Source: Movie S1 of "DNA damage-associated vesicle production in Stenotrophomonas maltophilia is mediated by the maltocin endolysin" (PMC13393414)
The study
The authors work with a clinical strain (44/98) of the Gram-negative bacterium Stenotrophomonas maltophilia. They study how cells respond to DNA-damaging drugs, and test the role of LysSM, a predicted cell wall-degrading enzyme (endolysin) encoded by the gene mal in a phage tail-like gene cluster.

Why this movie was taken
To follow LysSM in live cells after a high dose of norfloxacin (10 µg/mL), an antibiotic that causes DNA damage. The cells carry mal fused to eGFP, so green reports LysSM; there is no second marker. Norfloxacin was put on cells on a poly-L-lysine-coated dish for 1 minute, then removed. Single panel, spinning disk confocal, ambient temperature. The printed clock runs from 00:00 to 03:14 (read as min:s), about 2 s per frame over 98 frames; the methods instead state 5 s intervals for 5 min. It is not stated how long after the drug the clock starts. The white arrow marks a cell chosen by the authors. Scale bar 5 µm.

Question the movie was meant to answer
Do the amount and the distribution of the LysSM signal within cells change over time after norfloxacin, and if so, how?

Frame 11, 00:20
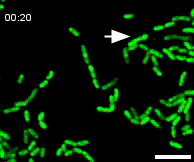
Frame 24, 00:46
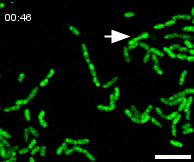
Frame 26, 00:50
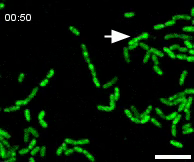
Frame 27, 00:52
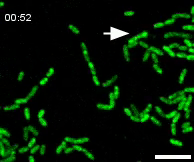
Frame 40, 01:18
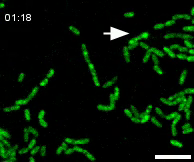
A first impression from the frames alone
LysSM becomes two-ended in the arrowed group during the recording. Frames: after the 00:16 step this rod looks evenly filled. From about 01:12 its outer tip stands out from the inner part, is most compact around 01:50-02:18, and then partly blends with the flanking rod. The free end is already bright at 00:00, so only the opposite tip changes. The contrast grows mainly because the inner part dims relative to other cells, so existing protein could be redistributing. Inference: polar binding, aggregation or exclusion by a nucleoid compacted by DNA damage. Known: a free cytoplasmic GFP fusion mixes along a short cell within about a second, so a bias lasting a minute needs a sustained cause. Tilt, display clipping and overlap remain serious alternatives.

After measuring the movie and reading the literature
Bacterial cell's second bright end appears gradually
In the cells the authors point to, the green-tagged cell wall-cutting enzyme does come to look brighter at a second end, but mostly because the neighbouring part fades, some other cells in the same field shift as much, and the authors already describe bright ends.

What cannot be tested comes first: there is one optical plane, no untreated cells and no free eGFP, so neither the cause nor a drug effect can be established here.

The arrowed structure is a chain of two rods or a dividing cell: a bright free end, a dim junction and a lower-left rod beside a flanking rod. In that one rod the outer tip does come to stand out. Its ratio to the inner part is 0.97-0.99 in frames 5-8, about 1.0 to frame 19, and rises to 1.29 by frames 60-64. Display scaling alone cannot turn near-equal regions into unequal ones. Yet the 'evenly filled' start is misleading: the frame 9 step lifts dim pixels 1.94x and bright ones 1.10x, and seconds earlier the rod is beaded with a septal-side focus. In frames 1-2 the ratio was already 1.13.

The tip itself does not brighten relative to other cells: +0.04 log2 after histogram matching, while the inner part loses 0.30. The first reader also noted this dimming.

Is the rod unusual? Its change, about 0.40 log2, is matched by 4 of 10, 3 of 11 or 3 of 13 other rods in this movie, depending on segmentation, with median 0.27 and noise near 0.08. It sits in the upper part of a broad range. Early change exceeds late change in most rods (8/10, 9/11, 9/13). Movie S2 agrees on average, but only 0/7, 2/7 or 2/9 rods change that much and most are near noise.

A changing optical section while cells and stage settle is my leading inference, at 45%. Early drift and growing haze favour it. Perfect Focus, the failure of simple blur, the absence of a field-wide gradient and the unequal behaviour of rods count against it. Real loss or movement of a septal-side pool is close behind at 35%. Overlap with the flanking rod is unlikely, since the flank dims.

The source paper already names the event: the legend says polar foci appear in the arrowed cell, and the text reports re-localization to poles. Fig. 13 shows beads at ends and along rods at 2 h, without an untreated panel. Centre-to-pole movement of tailocin sheaths is known in Pseudomonas protegens, and polar pools through nucleoid occlusion in E. coli. What remains is a caution about one cell: its second bright end emerges by fading beside it, not by measurable build-up.

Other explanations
1. Real loss or movement of a septal-side LysSM-eGFP pool over 1-2 min: about 35%. For: changes differ from rod to rod and are above split-half noise in S1; ratio inversion cannot come from a monotone display map. Against: the outer tip does not gain; S2 is close to noise in most rods; no controls.
2. Display step and clipping alone: about 5%. It hides early structure, but the ratio was 0.77-0.99 just before the step (f3-8) and rose long after it.
3. Overlap with the flanking rod: about 5%. The flank falls 162 to 112 at position 0.82, f3-8 to f45-64, so it does not feed the tip.
4. New synthesis or polar recruitment (the authors' 'upregulation'): about 5%. The tip is flat against the field, and brightness jumps field-wide at f9 in S1 and f5 in S2, as a display or acquisition change would.
5. Uneven bleaching or other: about 5%, untested.
In-plane blur is rejected as sole cause: blurring f5-8 takes the ratio 0.98 to 0.90, not up. Nucleoid exclusion or aggregation fits rival 1 and is untested.

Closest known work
Nearest: PMC13393414 (source, opened): names the same event in the same cell; reads it as upregulation and arrival at poles, without traces. Left as new: only that in this one rod the tip stays flat while the adjacent part dims.
PMC7815802 (opened): in Pseudomonas protegens after mitomycin C, tailocin sheath proteins form at cell centre, then gather as distinct polar foci before lysis. Same direction; different protein, first seen about 90 min after induction.
PMC4123723 (opened): GFP-tagged proteins in E. coli become one- or two-ended by aggregation plus nucleoid occlusion, two-ended at higher expression; free GFP is not localized. No drug, tens of minutes.
PMC5966378 (opened): DnaK-IpaC complexes held at poles by nucleoid occlusion, exchanging between poles within seconds (DnaK half-time 3.3 s), so fast two-ended pools are known; no DNA damage or endolysin.

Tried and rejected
- In-plane blur as cause: wrong direction.
- Field-wide tilt: no plane in the change map.
- Flanking-rod overlap: the flank dims.
- A general polar gain: median pole/mid 0.87 early, 0.76-0.81 later in 7 rods, a small sample.
- My first claim that the rod is 'not special' was too strong: on the wider count only 3-4 of 10-13 S1 rods change as much.
- My first claim that S2 repeats the settling holds for the averaged pattern only; most S2 rods are near noise.
- First script failed on an import; supplement images could not be shown.

